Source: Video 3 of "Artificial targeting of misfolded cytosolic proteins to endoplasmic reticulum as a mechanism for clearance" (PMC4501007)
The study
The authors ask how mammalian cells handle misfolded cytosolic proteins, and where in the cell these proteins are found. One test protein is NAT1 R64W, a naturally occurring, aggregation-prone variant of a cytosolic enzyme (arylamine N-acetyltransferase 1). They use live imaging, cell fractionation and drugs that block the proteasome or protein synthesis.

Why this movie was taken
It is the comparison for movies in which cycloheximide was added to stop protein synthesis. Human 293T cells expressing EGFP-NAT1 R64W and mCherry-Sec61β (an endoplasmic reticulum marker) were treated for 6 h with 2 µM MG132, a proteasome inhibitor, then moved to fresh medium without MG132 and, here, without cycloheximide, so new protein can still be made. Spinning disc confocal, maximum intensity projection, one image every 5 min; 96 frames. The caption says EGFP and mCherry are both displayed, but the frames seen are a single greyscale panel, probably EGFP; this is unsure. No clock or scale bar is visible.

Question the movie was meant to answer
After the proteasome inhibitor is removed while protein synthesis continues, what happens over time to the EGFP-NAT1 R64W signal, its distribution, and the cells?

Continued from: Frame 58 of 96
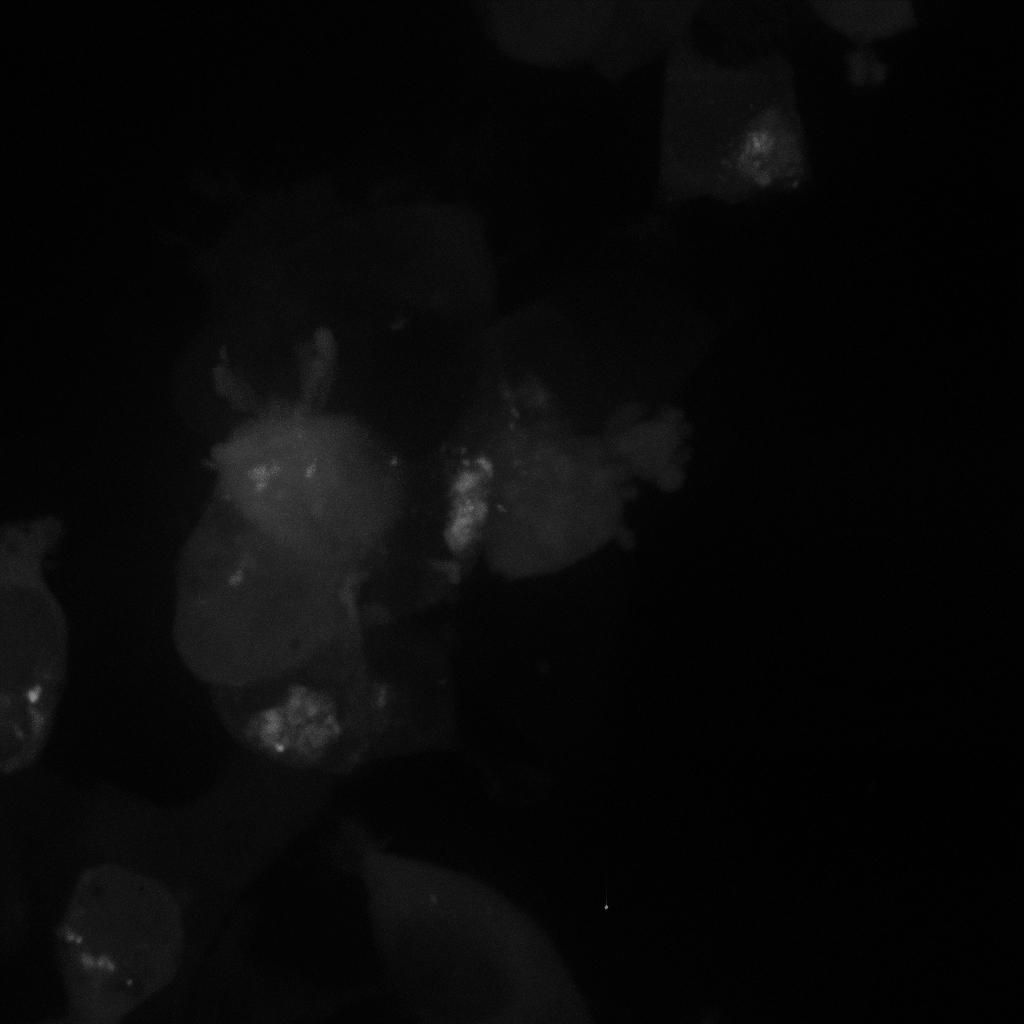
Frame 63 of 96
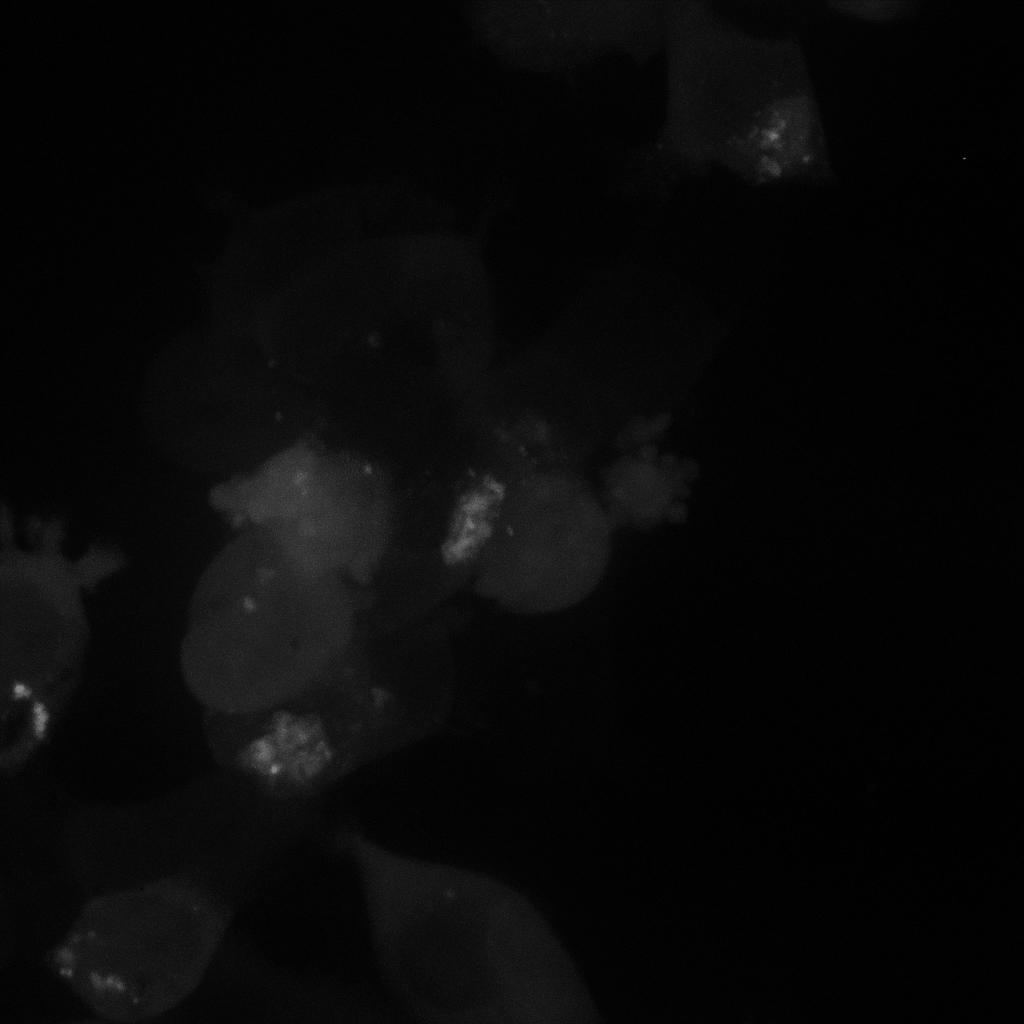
Several cells keep blebbing while retaining their NAT1 R64W haze, so the cortex is still being remodelled without gross membrane rupture. The cell that rounded up withdraws its finger-like projections within about ten minutes, pushes lobes along the edge of the neighbour that carries a small bright spot (the spot cell), then loses that ball shape as another lobe forms on its outer side. This irregular shape makes stable mitotic rounding less likely, but does not separate stress-driven blebbing from early apoptosis. Its large deposit first disappears altogether, then a few small granules come back into view at the end, so at least part of it had probably moved in depth.

The right-hand cell contracts into a smooth ball, leaving its lobes as a cluster joined by no more than a narrow neck. The left-hand cell extends new lobes while its bright aggregates stay in the body. The neighbouring column tilts and persists, and the large cluster below the spot cell keeps brightening, so resumed degradation, if under way, has not cleared these deposits after about five hours.

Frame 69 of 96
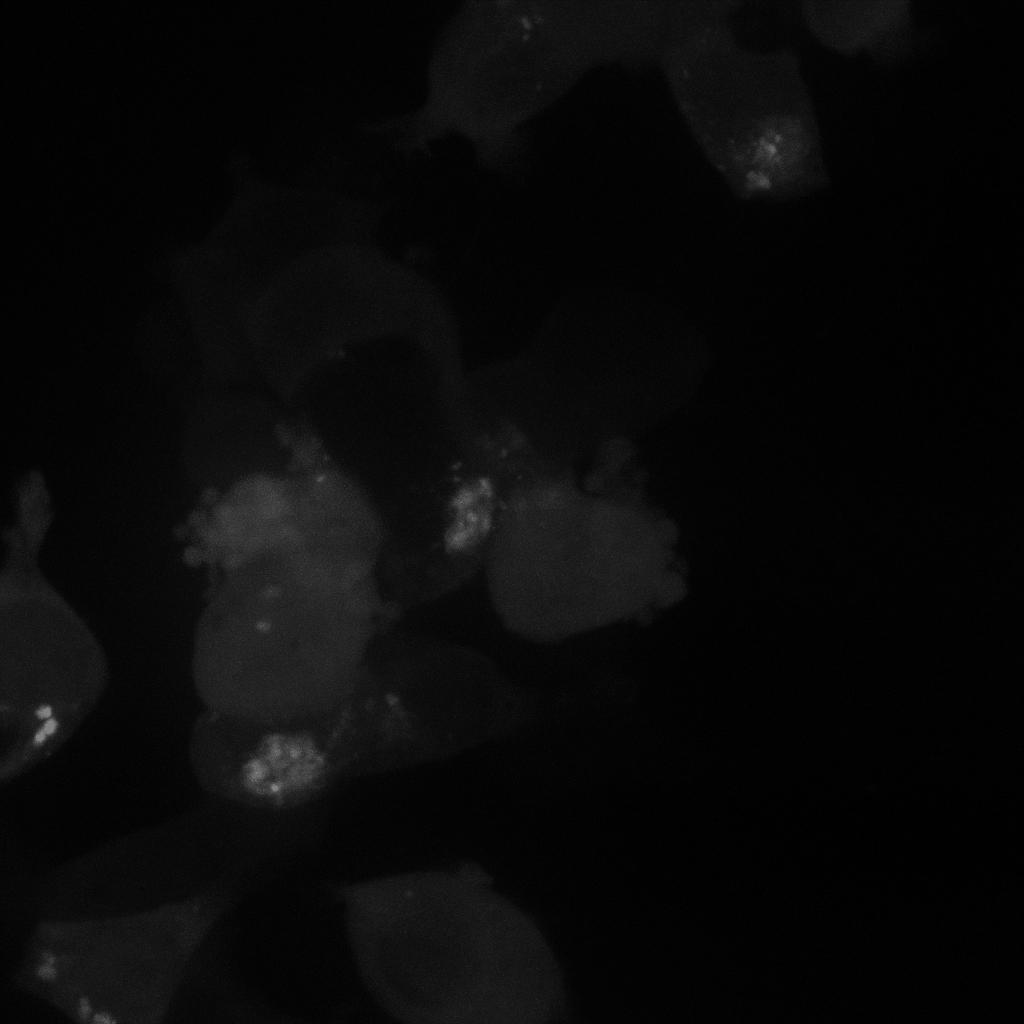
The blebbing cells still control their cortex, because their lobes grow and are taken back. In the upper group, the right-hand cell's body expands toward its lobe cluster over about 20 minutes and rejoins it, leaving smaller blebs on the outer margin. The rounded cell pushes out one large, smooth bleb that is gone within five minutes, then carries many small ones. Such retraction usually needs actomyosin to reassemble under the membrane, so both cells are probably alive, though early apoptosis remains possible.

Part of the rounded cell's lost deposit returns: its few granules brighten into a clump near its top over the first ten minutes, stay for about 15 more, then fade again by the end. The clump is dimmer and smaller than the original, but its return and loss favour movement through the imaged depth over complete dissolution. The cell's haze dims with it in the last five minutes.

Elsewhere, the left-hand cell draws its aggregates from an arc around a dark space into a few compact bodies. The large cluster below the spot cell becomes rounder, with more distinct granules, and again brightens, by about 10%. Aggregates still coalesce, and haze remains, so general clearance is not evident about 5.7 hours into the movie.

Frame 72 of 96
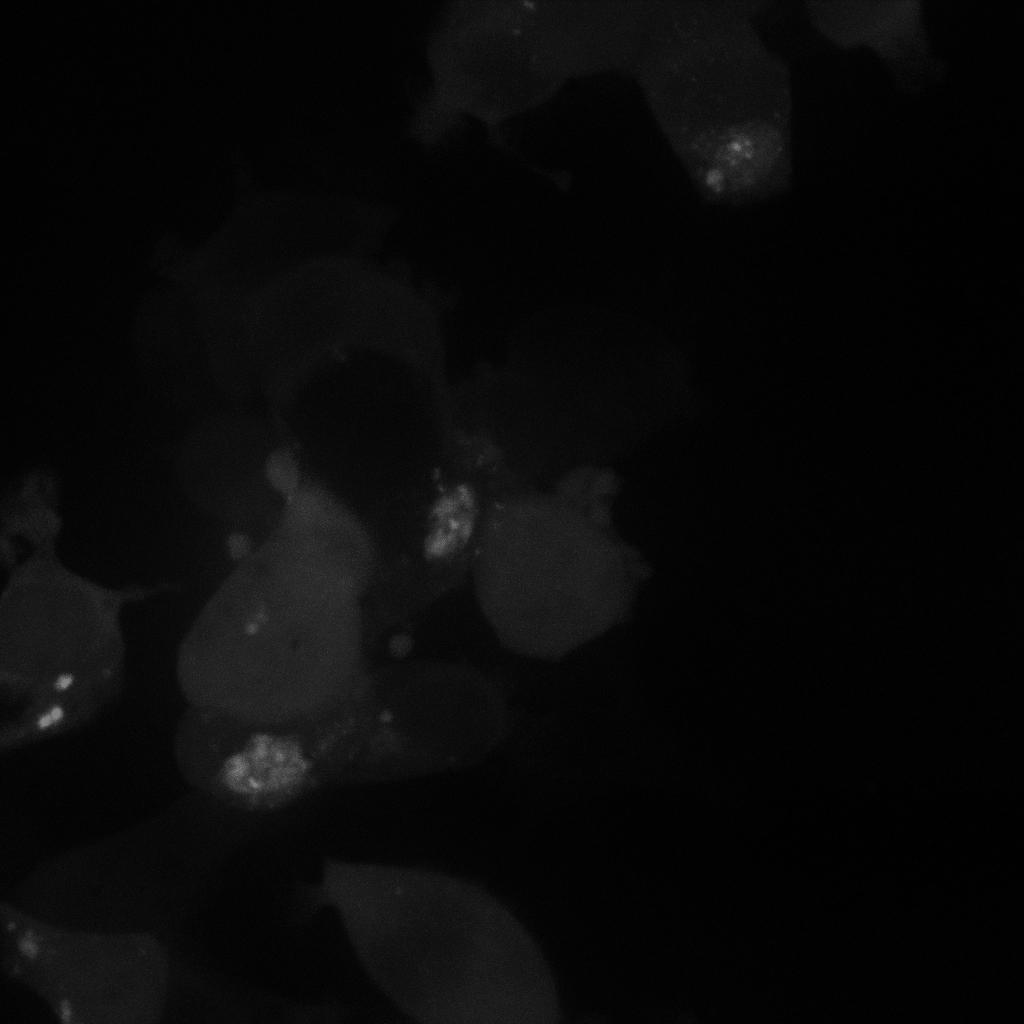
The rounded cell's bright mass drops out of view within about 15 minutes, about six hours into the movie. Its thick lobe breaks into a cluster of small ones, which shrinks to one side lobe and one at a narrow tip, while its haze, the brightest in the group, falls to little above that of the spot cell beneath it. What remains is a smooth, tapered outline against the spot cell. Probably some blebs are pulled in by reassembled actomyosin, but retraction alone would not dim the body, so the cell may also be lifting out of the imaged depth or losing protein. The side lobe and another sphere beside the spot cell look separate; some blebs may have pinched off, though thin stalks could be missed.

The right-hand cell smooths most of its outer margin, which favours reversible stress over advancing apoptosis there, without excluding it.

The left-hand cell pushes out a sideways process that soon thins, and one bright NAT1 R64W aggregate moves away from its paired neighbours, so they had clustered without fusing. The column and large cluster persist, as does the haze elsewhere, so general clearance is still not evident.

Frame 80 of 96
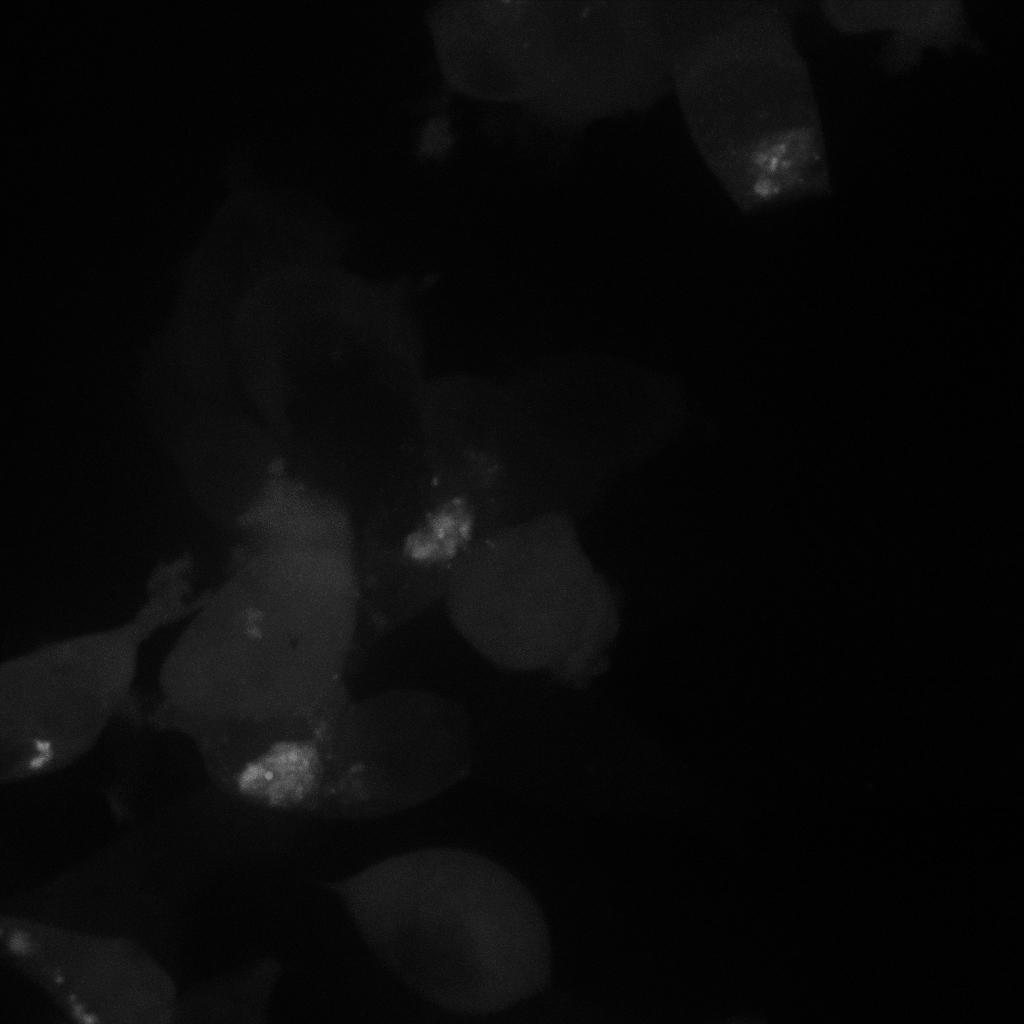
The cells keep blebbing, and only some of them spread again. Beside the spot cell, where a lone sphere lay, lobes cluster within five minutes and press against the cell body by ten to fifteen; most are gone by 25 minutes. The sphere was therefore probably the tip of a stalked bleb. A brighter, bean-shaped body also appears apart from the cell for about ten minutes, then all but vanishes. Its haze is stronger than the spot cell's, so it may come from the bright rounded cell, as an attached lobe or a shed fragment. The upper end then broadens with a ragged edge, probably by actin-driven spreading. The right-hand cell stays a compact ball with small blebs, now on its lower side.

The left-hand cell elongates and sends a thick, lobed process toward the spot cell, while its two separate NAT1 R64W aggregates come back together, mostly in the last 20 minutes.

Deposits now differ in fate. The large cluster keeps its size and brightens slightly, the upper-right cell's granules hold steady, and the column becomes smaller and about 10% weaker. Compaction in depth could lower the column's projected signal, so this is not clear degradation. At about 6.6 hours general clearance is not evident; ongoing synthesis may be offsetting degradation.

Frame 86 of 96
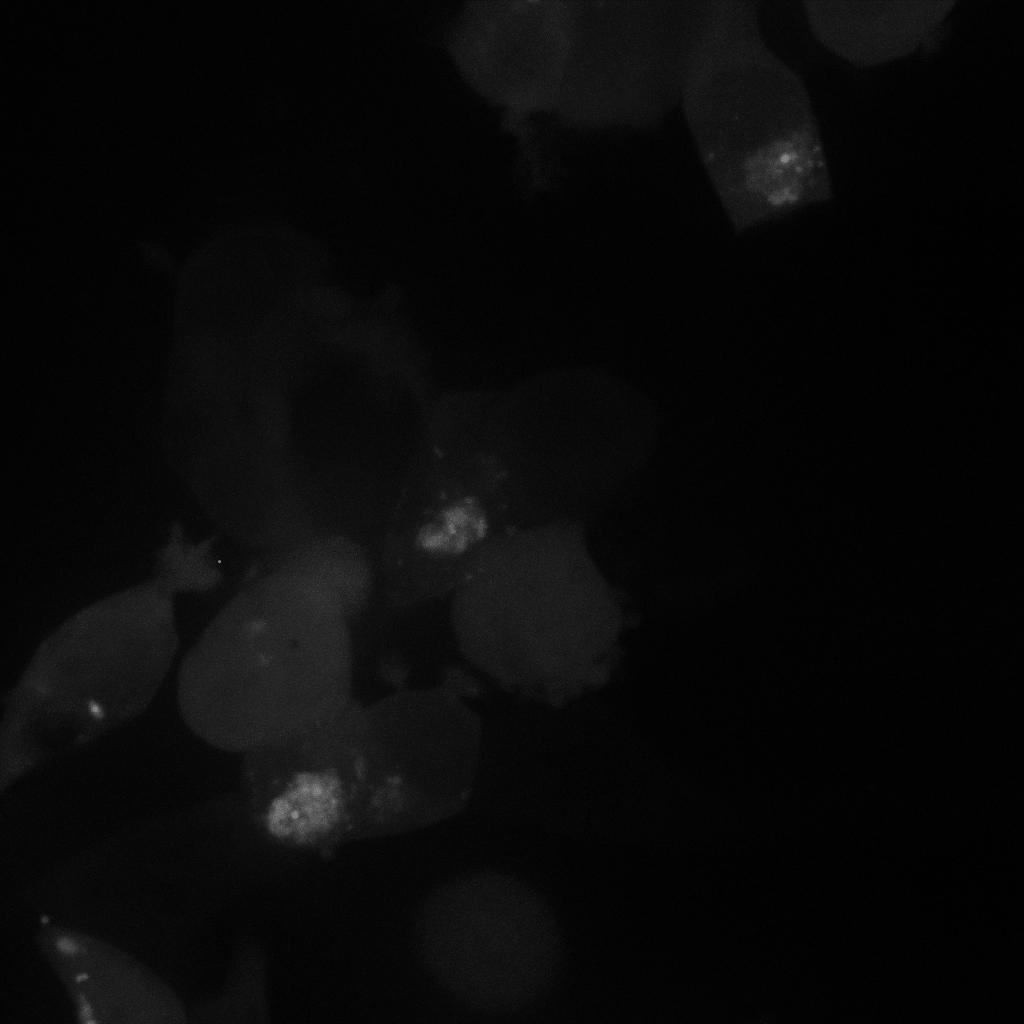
At least one cell probably enters mitosis while others contract or spread. The smooth cell at the bottom holds a large haze-poor oval, probably its nucleus, which disappears within five minutes early in this interval, leaving the haze even throughout. Over the next 10–20 minutes the cell loses its pointed tip and becomes round, without obvious blebs. Cytosolic NAT1 R64W flooding the nuclear space as the nuclear envelope breaks down would explain this, though the cell also dims and blurs as it lifts out of focus, and there is no DNA marker.

The spot cell draws in its base and rounds up, while the ragged end above it becomes a smooth, blurring cap, perhaps what is left in view of the earlier rounded cell. The left-hand cell retracts a side lobe within five minutes, yet keeps its process toward the spot cell, where the ragged tip probably reflects actin-driven protrusion.

The left-hand cell's paired aggregates become one compact spot, through fusion, overlap or one leaving view, near a dark space that may be a vacuole or an indentation. The large cluster brightens by a further 15% without spreading, while the column weakens by about as much and the upper-right cell's clumps become a broader, more granular group. Deposits and haze at about 7.1 hours still argue against general clearance.

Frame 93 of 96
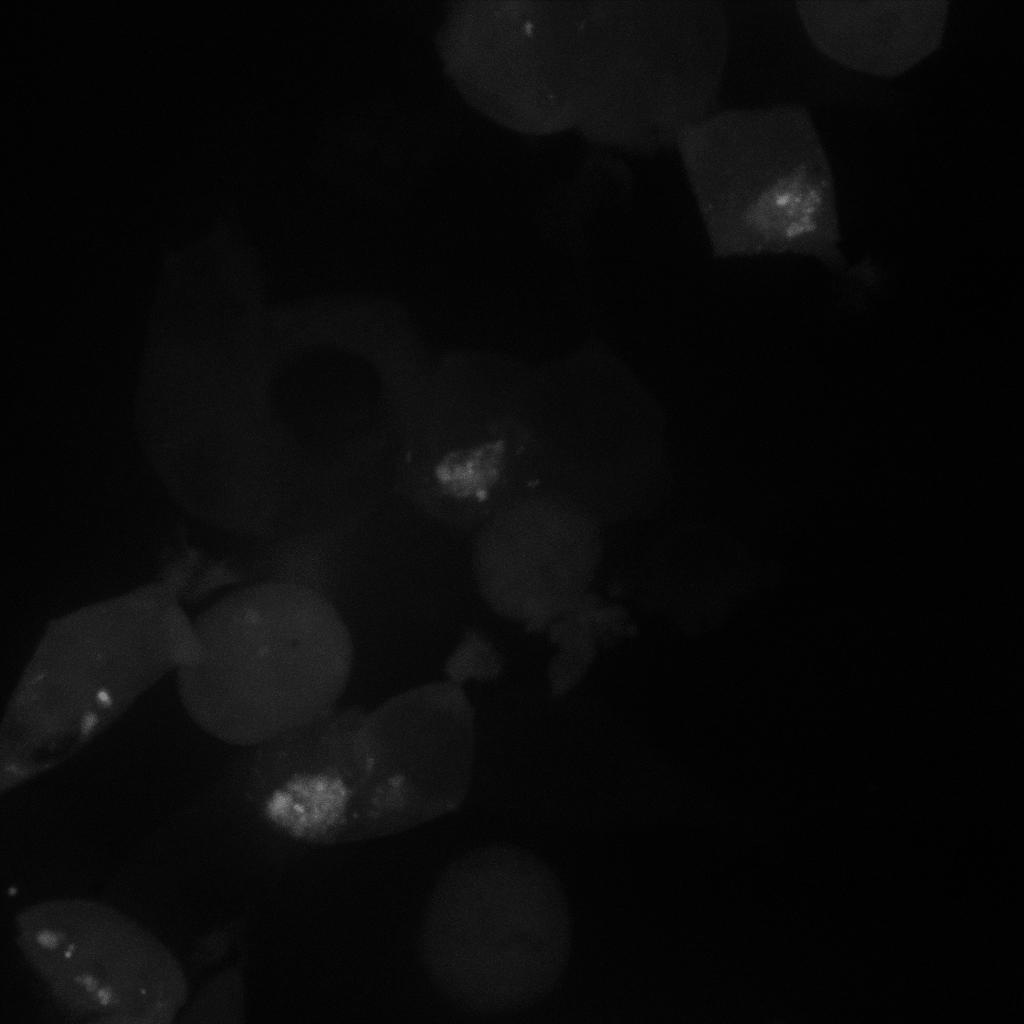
The cells keep remodelling their surfaces without general clearance of NAT1 R64W. The spot cell becomes a smooth sphere within about ten minutes and stays round, which fits mitotic entry or sustained cortical contraction; it shows no nuclear shadow whose loss could decide. The cap above it blurs into a faint glow, so that neighbouring cell is probably lifting out of the imaged depth rather than degrading its protein. The bottom cell, probably mitotic, comes back into focus, stays round, and by the end shows a faint dark bar across its middle. Chromosomes aligned on a metaphase plate would exclude the soluble protein in this way, but the contrast is weak.

The right-hand cell draws its broad body into a small ball over the second half of the interval, leaving ragged, haze-filled lobes on its lower side. Its haze falls by about a sixth as it shrinks, so it may be lifting away or shifting volume into the lobes. The cell with the large cluster pushes out a fan-shaped protrusion, probably by actin assembly.

In the left-hand cell, the single compact spot becomes two aggregates again in the last five minutes, so overlap or movement out of view now seems likelier than fusion. The large cluster and column dim by about 15% but persist as compact granular masses at about 7.7 hours. Degradation or shifts in depth could explain the dimming.

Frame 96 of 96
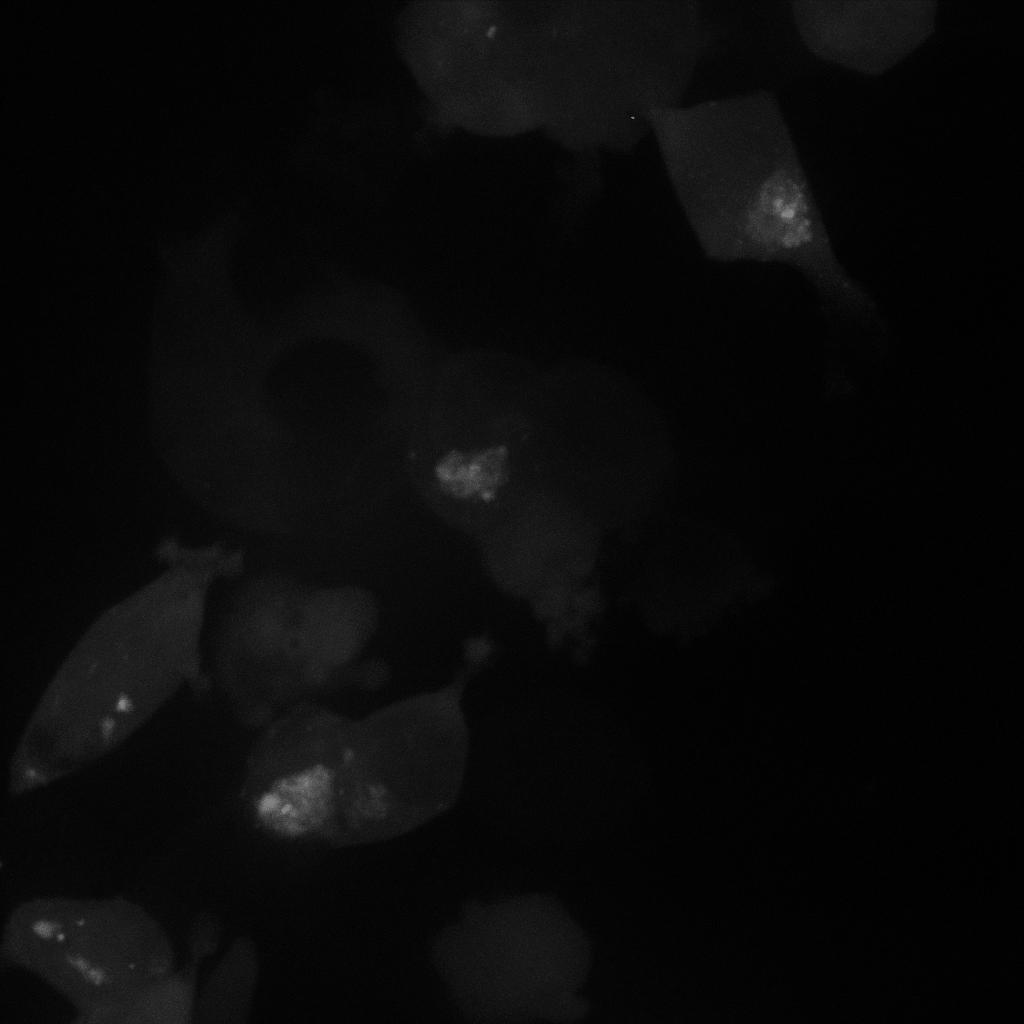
The round cells lose their smooth outlines while NAT1 R64W deposits remain. The spot cell stays spherical for about five minutes, then pushes out small lobes on the side away from the left-hand cell, and by the end bulges into one large lobe while its body loses about half its haze within ten minutes. Lifting out of the imaged depth or leakage through a failing membrane could cause that; proteasomal degradation is unlikely to be so fast. The bottom cell also becomes ragged within ten minutes. Renewed cortical blebbing is likely; after its nuclear shadow vanished and it stayed round for about an hour, blebbing late in mitosis is a good candidate, but neither cell shows a clear cleavage furrow. The fan-shaped protrusion shrinks to a stalked knob, whereas the upper-right cell extends a tail.

One of the left-hand cell's paired aggregates disappears within five minutes and returns over the next ten, which supports movement through the imaged depth rather than fusion or degradation.

The large cluster and column persist with haze in other cells at about 7.9 hours, and the upper-right cell's cluster and haze are at their brightest. With synthesis continuing, these cells move NAT1 R64W around, and several also hold more of it than at the start.

